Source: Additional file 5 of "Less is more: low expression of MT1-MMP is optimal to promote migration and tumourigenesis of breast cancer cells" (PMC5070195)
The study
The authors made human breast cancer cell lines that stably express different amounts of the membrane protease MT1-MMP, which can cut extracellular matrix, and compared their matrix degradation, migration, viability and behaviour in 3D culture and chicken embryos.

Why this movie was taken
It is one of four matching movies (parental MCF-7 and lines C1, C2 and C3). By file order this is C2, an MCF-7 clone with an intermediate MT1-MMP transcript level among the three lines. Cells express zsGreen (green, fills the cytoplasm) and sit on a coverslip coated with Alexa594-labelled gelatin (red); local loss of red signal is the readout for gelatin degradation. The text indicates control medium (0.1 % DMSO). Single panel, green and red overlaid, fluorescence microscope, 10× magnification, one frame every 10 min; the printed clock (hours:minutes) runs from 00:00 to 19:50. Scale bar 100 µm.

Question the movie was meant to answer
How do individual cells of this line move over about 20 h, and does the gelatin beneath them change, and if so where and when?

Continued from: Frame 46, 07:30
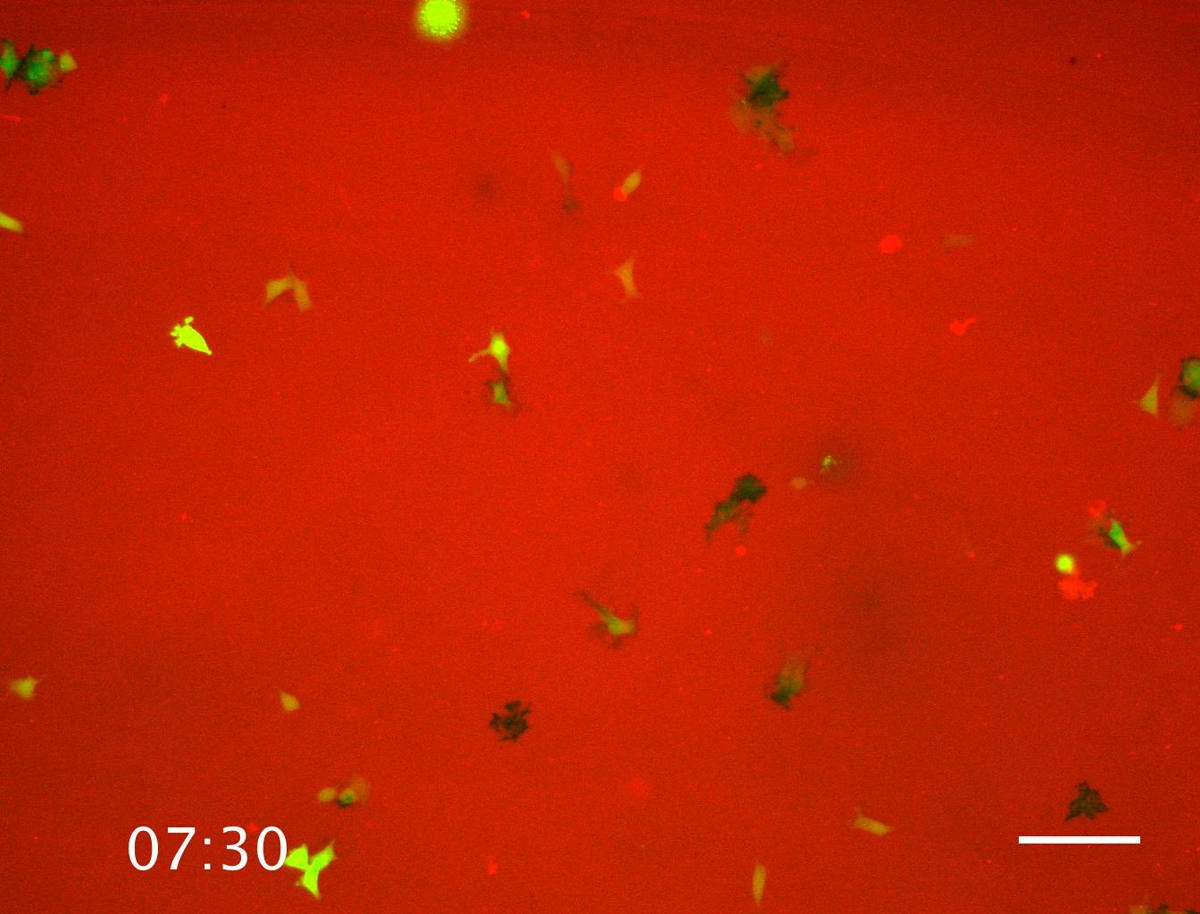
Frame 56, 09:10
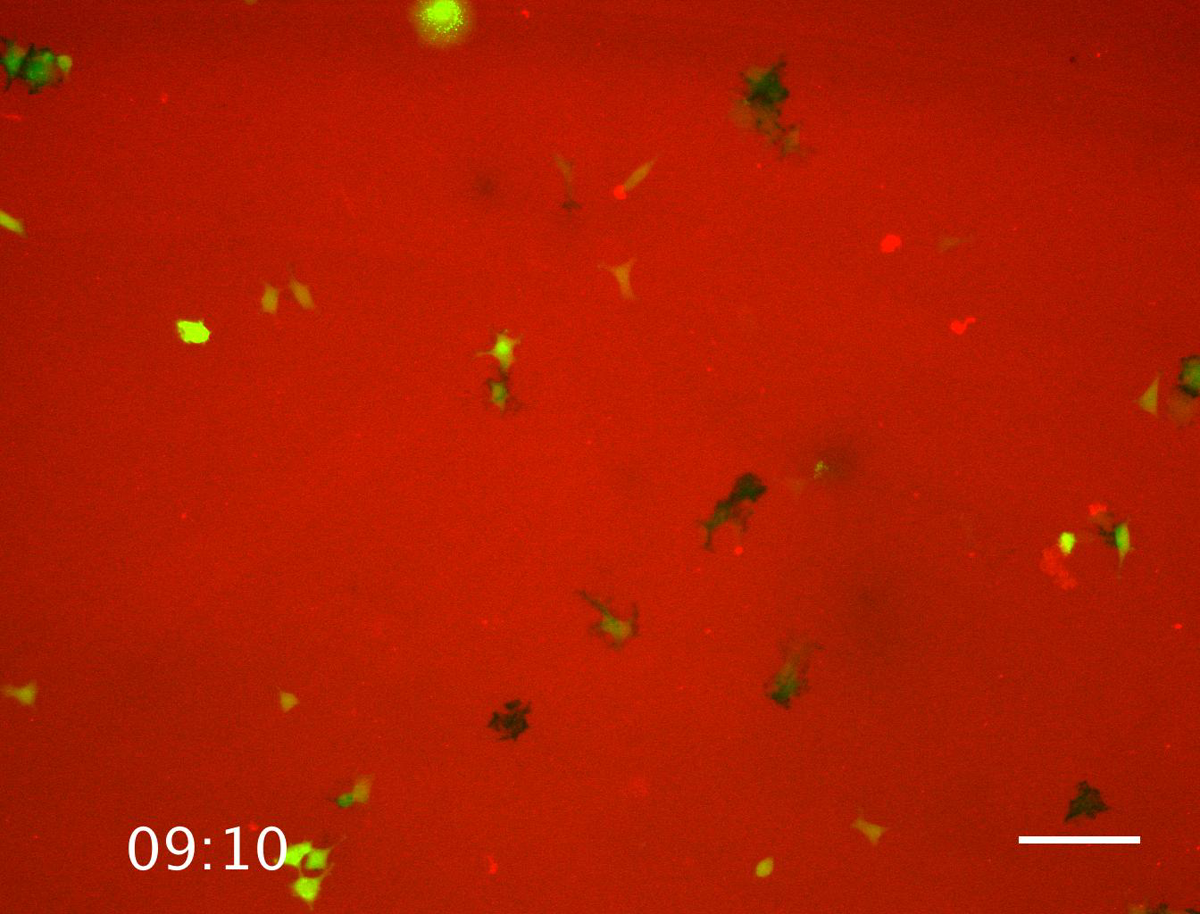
The digesting cells are deepening and branching the zones they already hold rather than opening long new tracks. In the star zone the advancing body barely moves, by under 10 µm, but the gelatin beneath it darkens and sharpens while a fainter body holds the second prong, as expected if each cell keeps cutting with MT1-MMP where it is anchored. That supports dose by contact time: the cell arrives first and the loss catches up. The same lag appears in three other places. The top cluster's lower part now overlies ragged dark loss, the cell below the star darkens the gelatin under its recent upward stretch, and the central bright cell, parked beside its old patch since about 06:20, now has thin dark lines beneath its body and processes.

Shape change remains uncoupled from cutting. The brightest cell rounds, elongates, becomes triangular and compacts again within 80 min, leaving no mark. The upper-left pair separates cleanly, leaving only a very faint mark of 6-7 % loss where it had been spread. The lower-left lobes resolve into three bodies, favouring three cells. One spindle cell lengthens with its tip still on a gelatin aggregate; at the right, another aggregate is displaced and stretched beside a moving round cell, probably by traction. The vacant ring is essentially unchanged.

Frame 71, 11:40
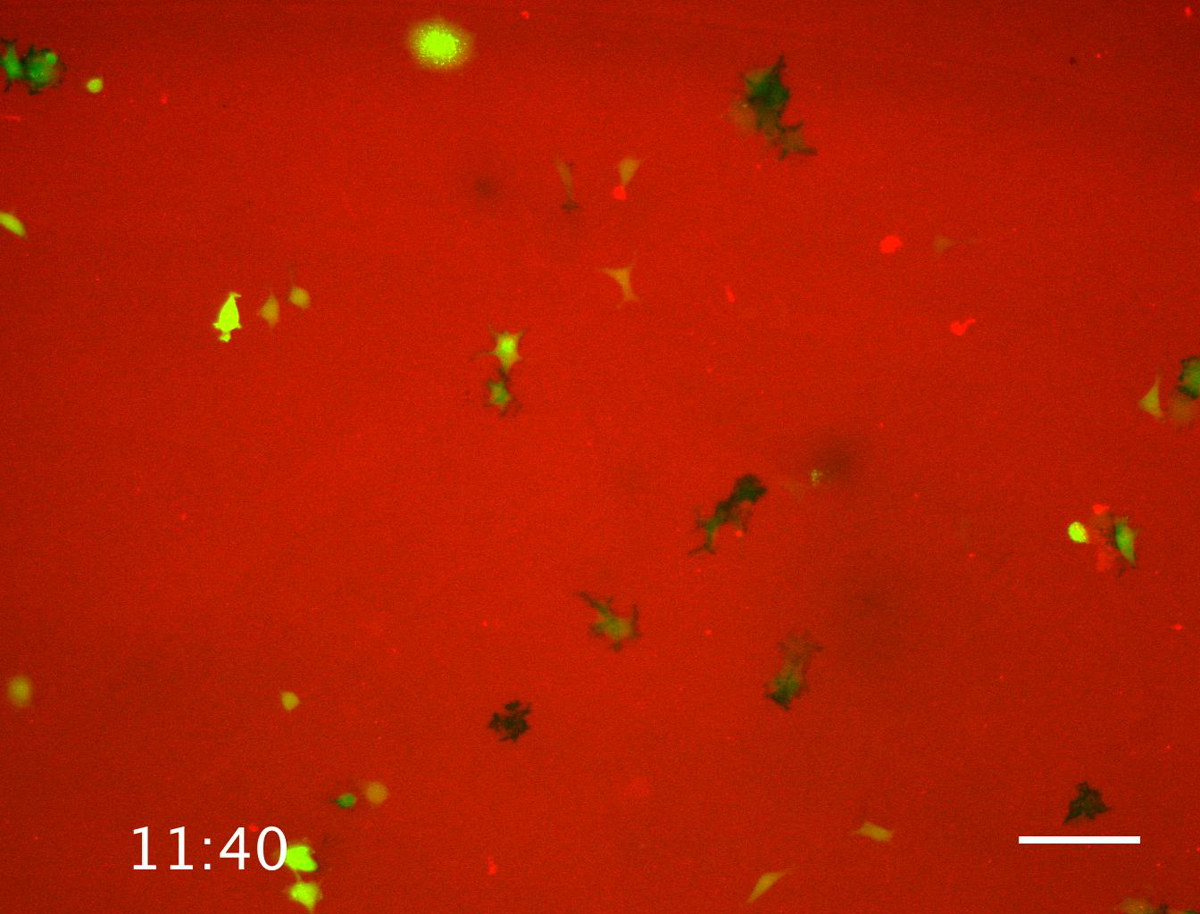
The digesting cells are still cutting in small steps from anchored positions. In the top cluster, the lower cell spreads its arms sideways by about 20 µm, and the gelatin beneath them darkens into a branched zone by 10:20 that persists, as expected if MT1-MMP acts under new adhesions; the cluster's cleared area grows by nearly half. The star zone's advancing cell pushes its forked end out by about 10 µm. The central bright cell stays beside its old patch and the lines beneath it branch and deepen, outlining its processes, so prolonged residence does bring cutting here, only slowly. The V-shaped cell also enlarges its zone. The vacant ring and lower-right patch have plateaued, although the very dim lower-right cell is still in place, so a maker need not leave for cutting to slow.

At the right, the digesting cell elongates and new loss appears along its lower half from about 09:50. An aggregate is gathered roughly 40 µm toward it between 10:20 and 11:20, so that cell, rather than its round neighbour, is probably reeling it in.

The brightest cell alternately rounds and extends, advancing about 30 µm without a track. One lower cell becomes spindle-shaped by 10:00, while one at the left edge rounds and stays round. A small round cell leaves the upper-left cluster, probably weakly attached.

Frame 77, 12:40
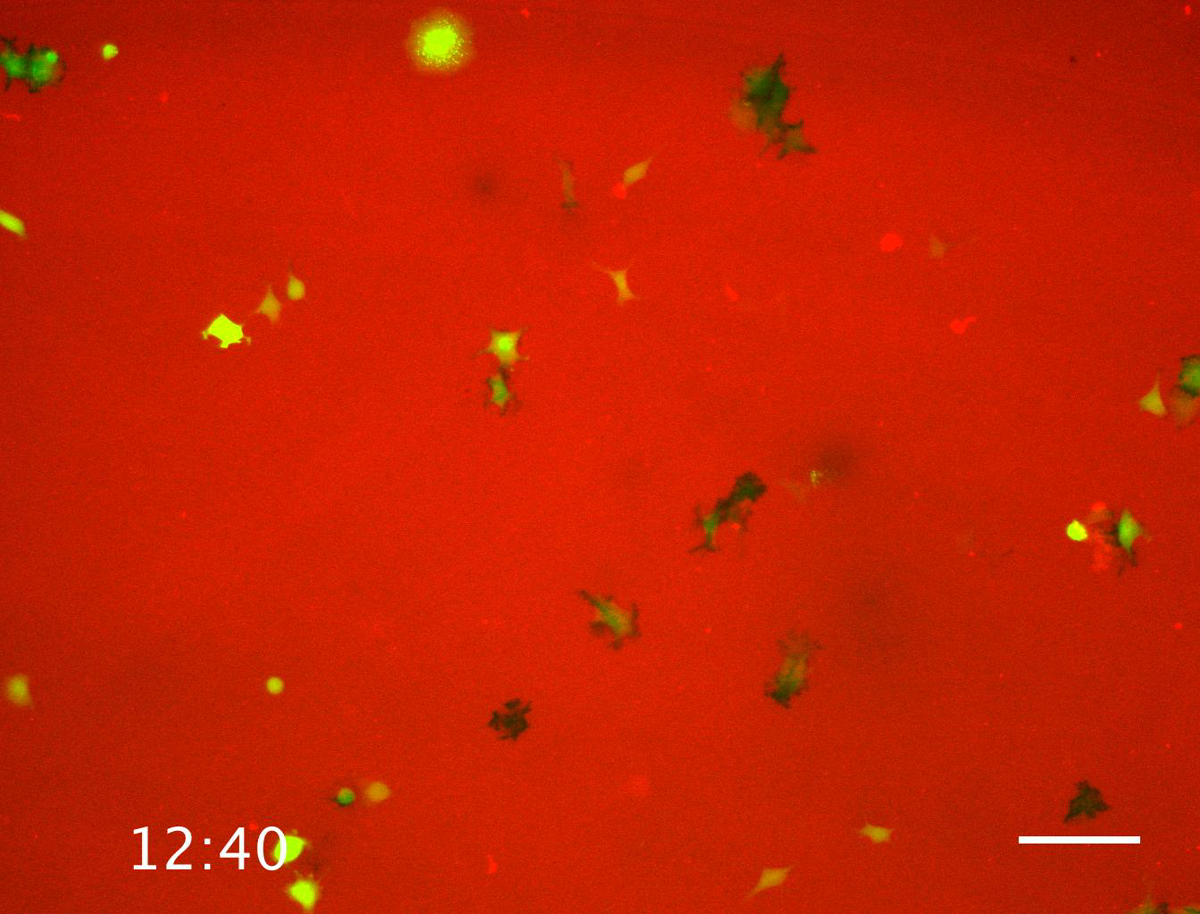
The digesting cells mostly hold their zones this hour, while adhesion turnover keeps reshaping cells that do not cut. The star-forming cells, the top cluster and the V-shaped cell keep nearly the same dark outlines, so MT1-MMP action there has slowed or is limited to gelatin already cleared. The exception is at the right, where the cell that gathered the aggregate contracts upward and broadens, and its dark zone becomes about a quarter larger. Part of this is gelatin exposed under its withdrawn lower end, whose persistence shows matrix loss rather than shading by the cell, but the fan also widens, so new cutting is likely.

The brightest cell collapses its long axis by 11:50, turns, then spreads several points by 12:40 about 15 µm away, again leaving no mark. The central cell extends sharper processes while the loss beneath it deepens only slightly. A cell touching an aggregate becomes spindle-shaped, extending away from it. The aggregate hardly moves, so this contact is probably weakly pulled or slipping.

The escaped round cell travels about 30 µm in small steps without a track, by weak adhesion or drift.

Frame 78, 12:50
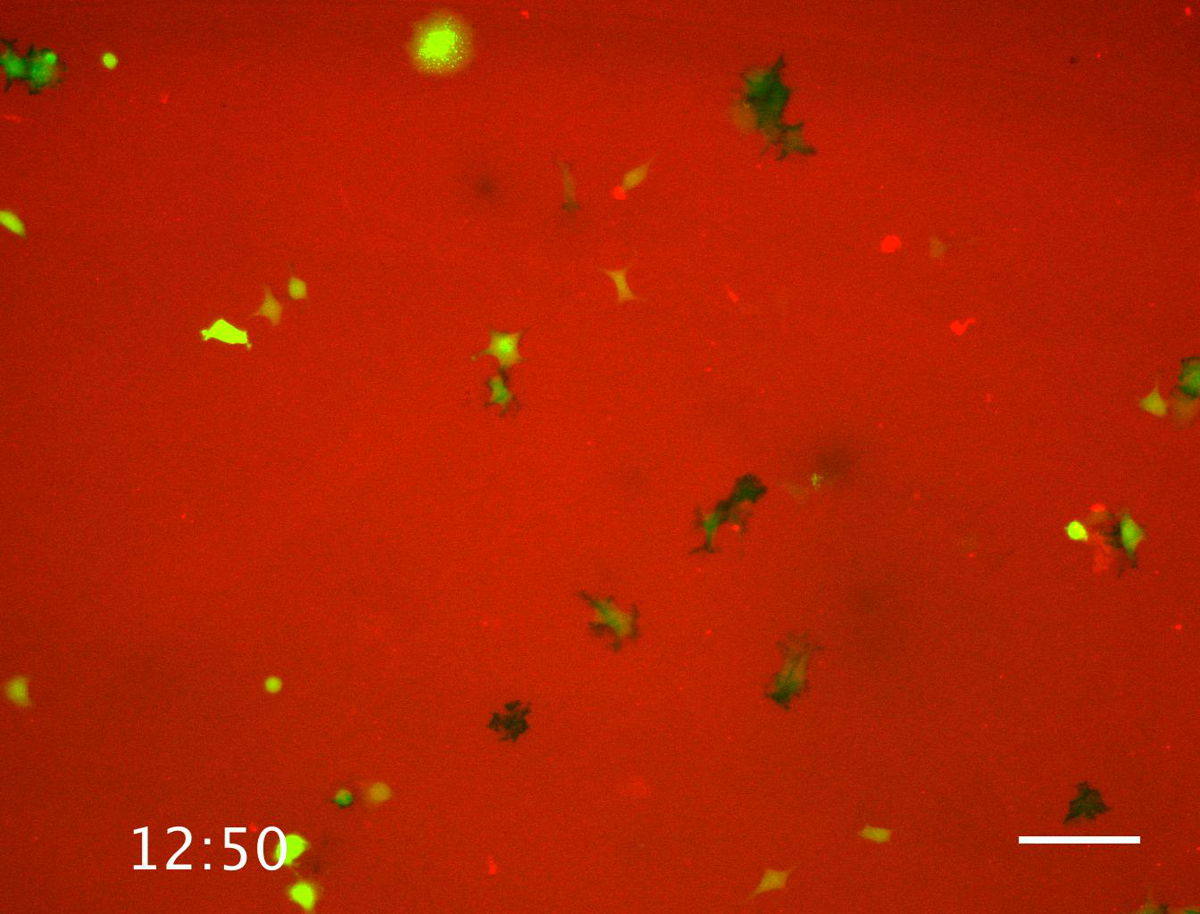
The cells remodel their protrusions over these 10 min, with no resolvable new digestion. The brightest cell pulls in most of the points it had just spread and draws out into a wedge along one axis, still in nearly the same place and with intact gelatin around it. Probably a few adhesions held while actomyosin contraction released the rest. The central bright cell sends a thin, curved process to one side, ending in a small swelling that may be a new contact or a retraction remnant. The concave cell above it shortens one long, fine process.

The star-forming cell, the V-shaped cell and the top cluster keep their dark outlines, so turning over a protrusion is much faster than clearing gelatin to a visible level. The gelatin dims across the whole field, again pointing to illumination rather than proteolysis. The escaped round cell shifts another 7 µm or so without a track, still compatible with weak attachment.

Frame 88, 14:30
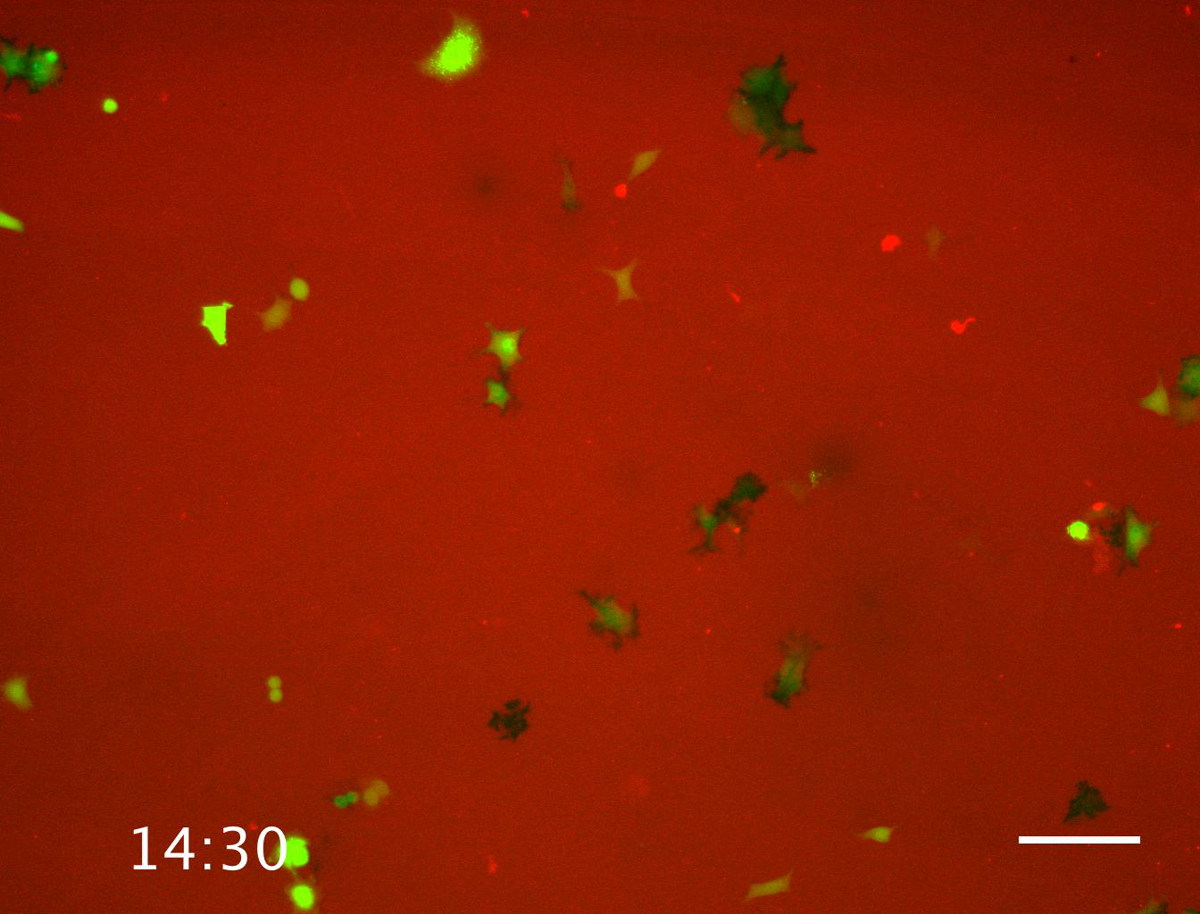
Several cells at lower left probably divide, which shows this population is still cycling, while the larger digestion zones keep growing. One isolated cell stays round until 13:40, then is two nearly equal, smaller bodies by 13:50 that remain in contact and swing around each other. This fits mitotic rounding followed by cytokinesis better than unequal apoptotic fragmentation. The gelatin under them shows no loss, so weak contact with the matrix may be limiting cutting. In the lower cluster a rounded cell becomes a doublet by 13:50 and a smaller one by 14:10; the smaller sits over the cluster's little digested patch, so digestion and division may coexist.

The right-hand cell that gathered the aggregate enlarges its zone by more than half, and the top cluster and V-shaped cell each widen theirs by about a quarter, although field-wide dimming makes this hard to see by eye. The ring and lower-right patch stay flat.

The large granular cell collapses from a disc to a crescent by 13:20, then gathers into a wedge, all over intact gelatin. It probably withdraws one side and polarises, though a dark internal vacuole could give the crescent. The brightest cell rounds, then re-extends at right angles to its former axis, leaving no mark. The spindle cell pulls away from its aggregate, supporting a slipping contact.

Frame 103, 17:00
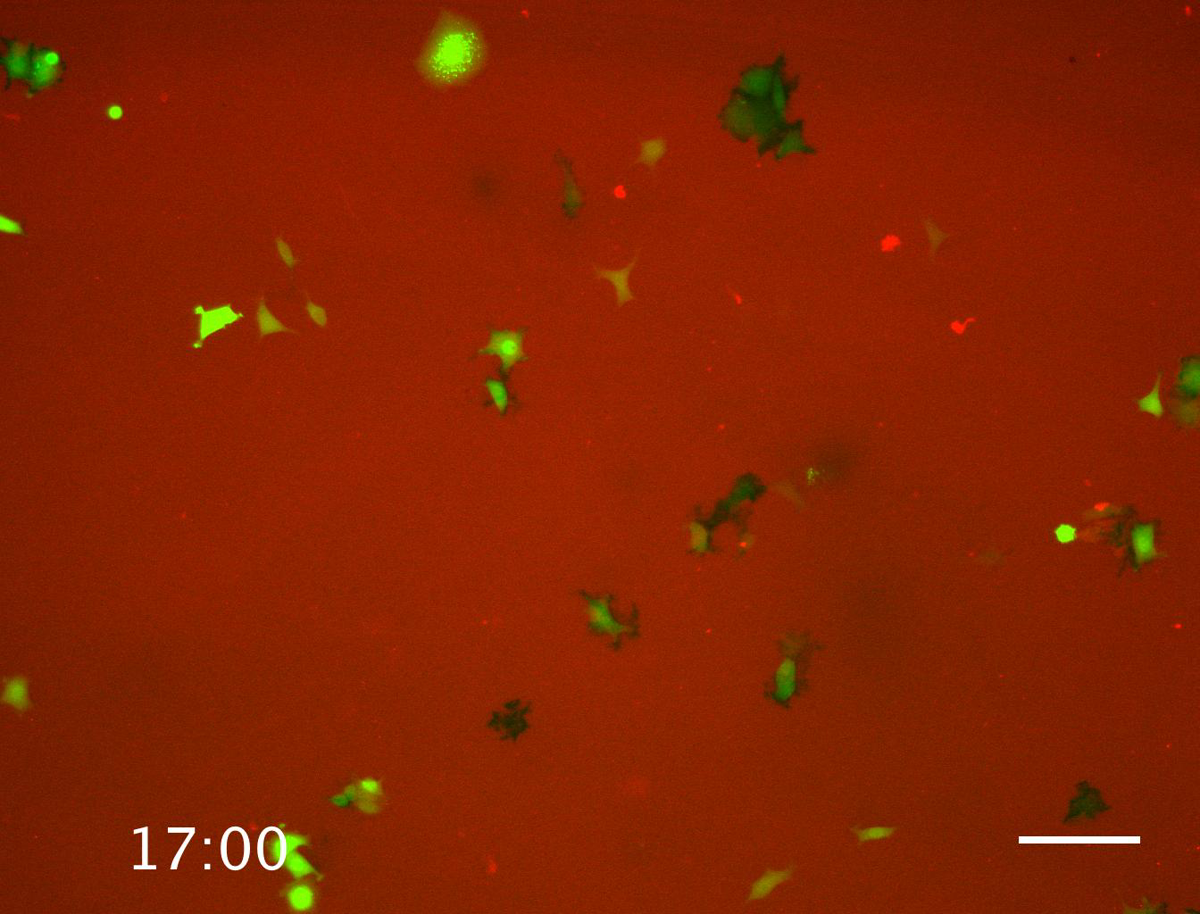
The top cluster opens a new digestion zone beside its old one, while other cells probably divide. The cluster's lateral cell, which at 14:30 lay over only slightly dimmed gelatin, spreads outward, and the matrix beneath it darkens gradually until its scalloped loss merges with the older patch by 17:00, enlarging the cluster's cleared area by about a third. This again fits MT1-MMP cutting after contact is established. The right-hand cell and a dim cell near the top, which had only a thin mark along its axis, also enlarge their zones.

Beside the brightest cell, a rounded cell becomes two bodies by 14:50; they flatten into spindles and separate by about 55-60 µm, strong evidence for division. They leave no new track. In the star zone, the cell on one prong rounds by 16:00, stays bright and round to 16:30, and is two touching bodies at 16:40, both on the same prong: a probable division, suggesting that a digesting cell can still cycle. The dim cell on the other prong and the one on the old spot were already there before the rounding.

The earlier doublet reaches the lower cluster, about 110 µm away, within 30 min, so it probably drifted before attaching there. The granular cell re-expands to a disc, so its polarisation was temporary.

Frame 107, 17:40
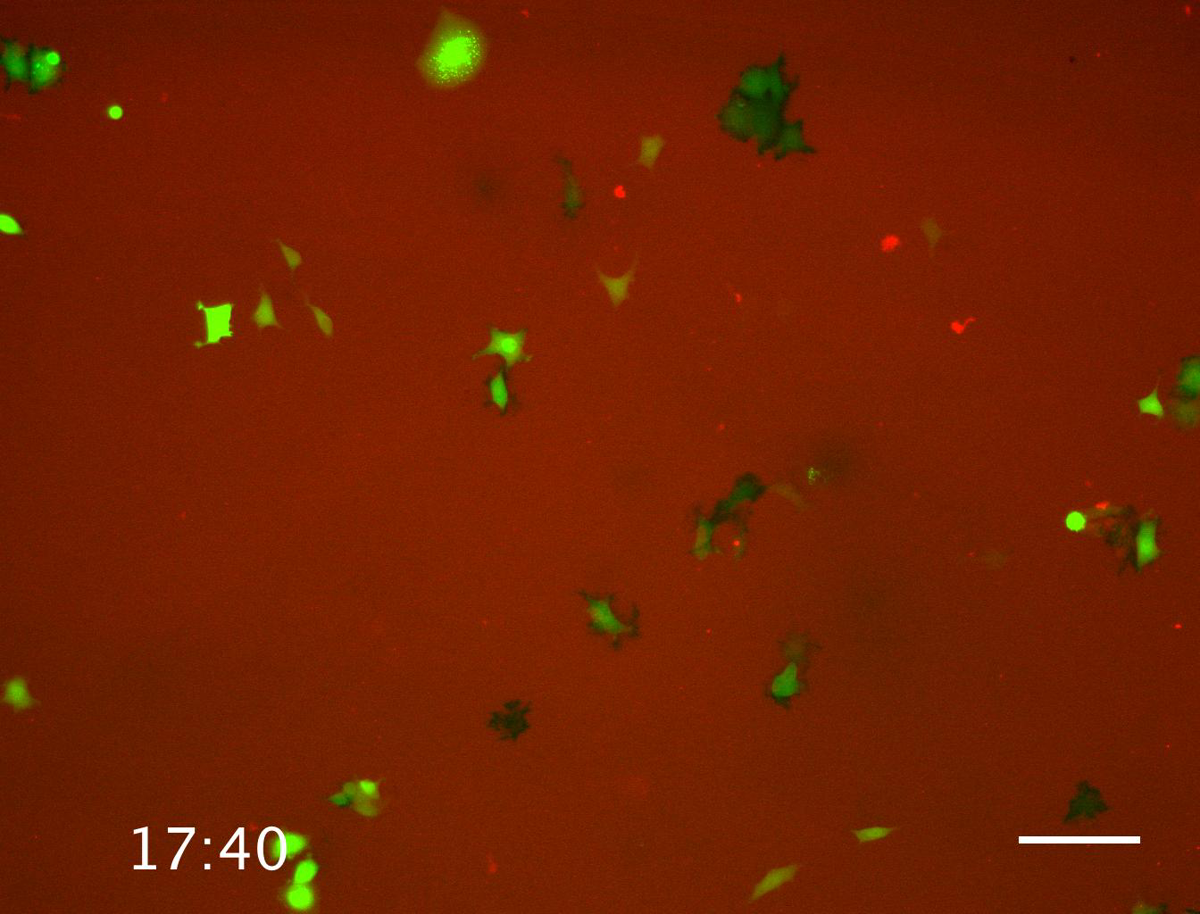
The star zone's probable daughters are reattaching together on one prong of the digested fork. Their joint outline, compact at 17:00, lengthens and becomes angular by 17:40, but the fork's cleared area hardly changes, so their renewed spreading has not yet brought measurable cutting. On the other prong, the separate dim cell that was there before the division elongates, and a gelatin fragment lying on it shifts about 6 µm inward with it, so this cell is probably pulling or carrying the fragment.

The two daughters near the brightest cell stay apart, draw out fine tails and still leave no loss. The brightest cell changes from wedge to square, stretches sideways, then turns upright and squares up again, all nearly in place over intact gelatin, so rapid adhesion turnover alone does not produce digestion. The neighbour beneath the central cell narrows into a spindle while its dark footprint persists. The cell beside the gathered aggregate rounds up and shifts about 14 µm without a track.

Slow cutting continues elsewhere. The dim cell near the top and the right-edge cells deepen and widen their marks, and the loss under the central bright cell inches up, while the V-shaped zone, the ring and the lower-right patch hold their outlines.

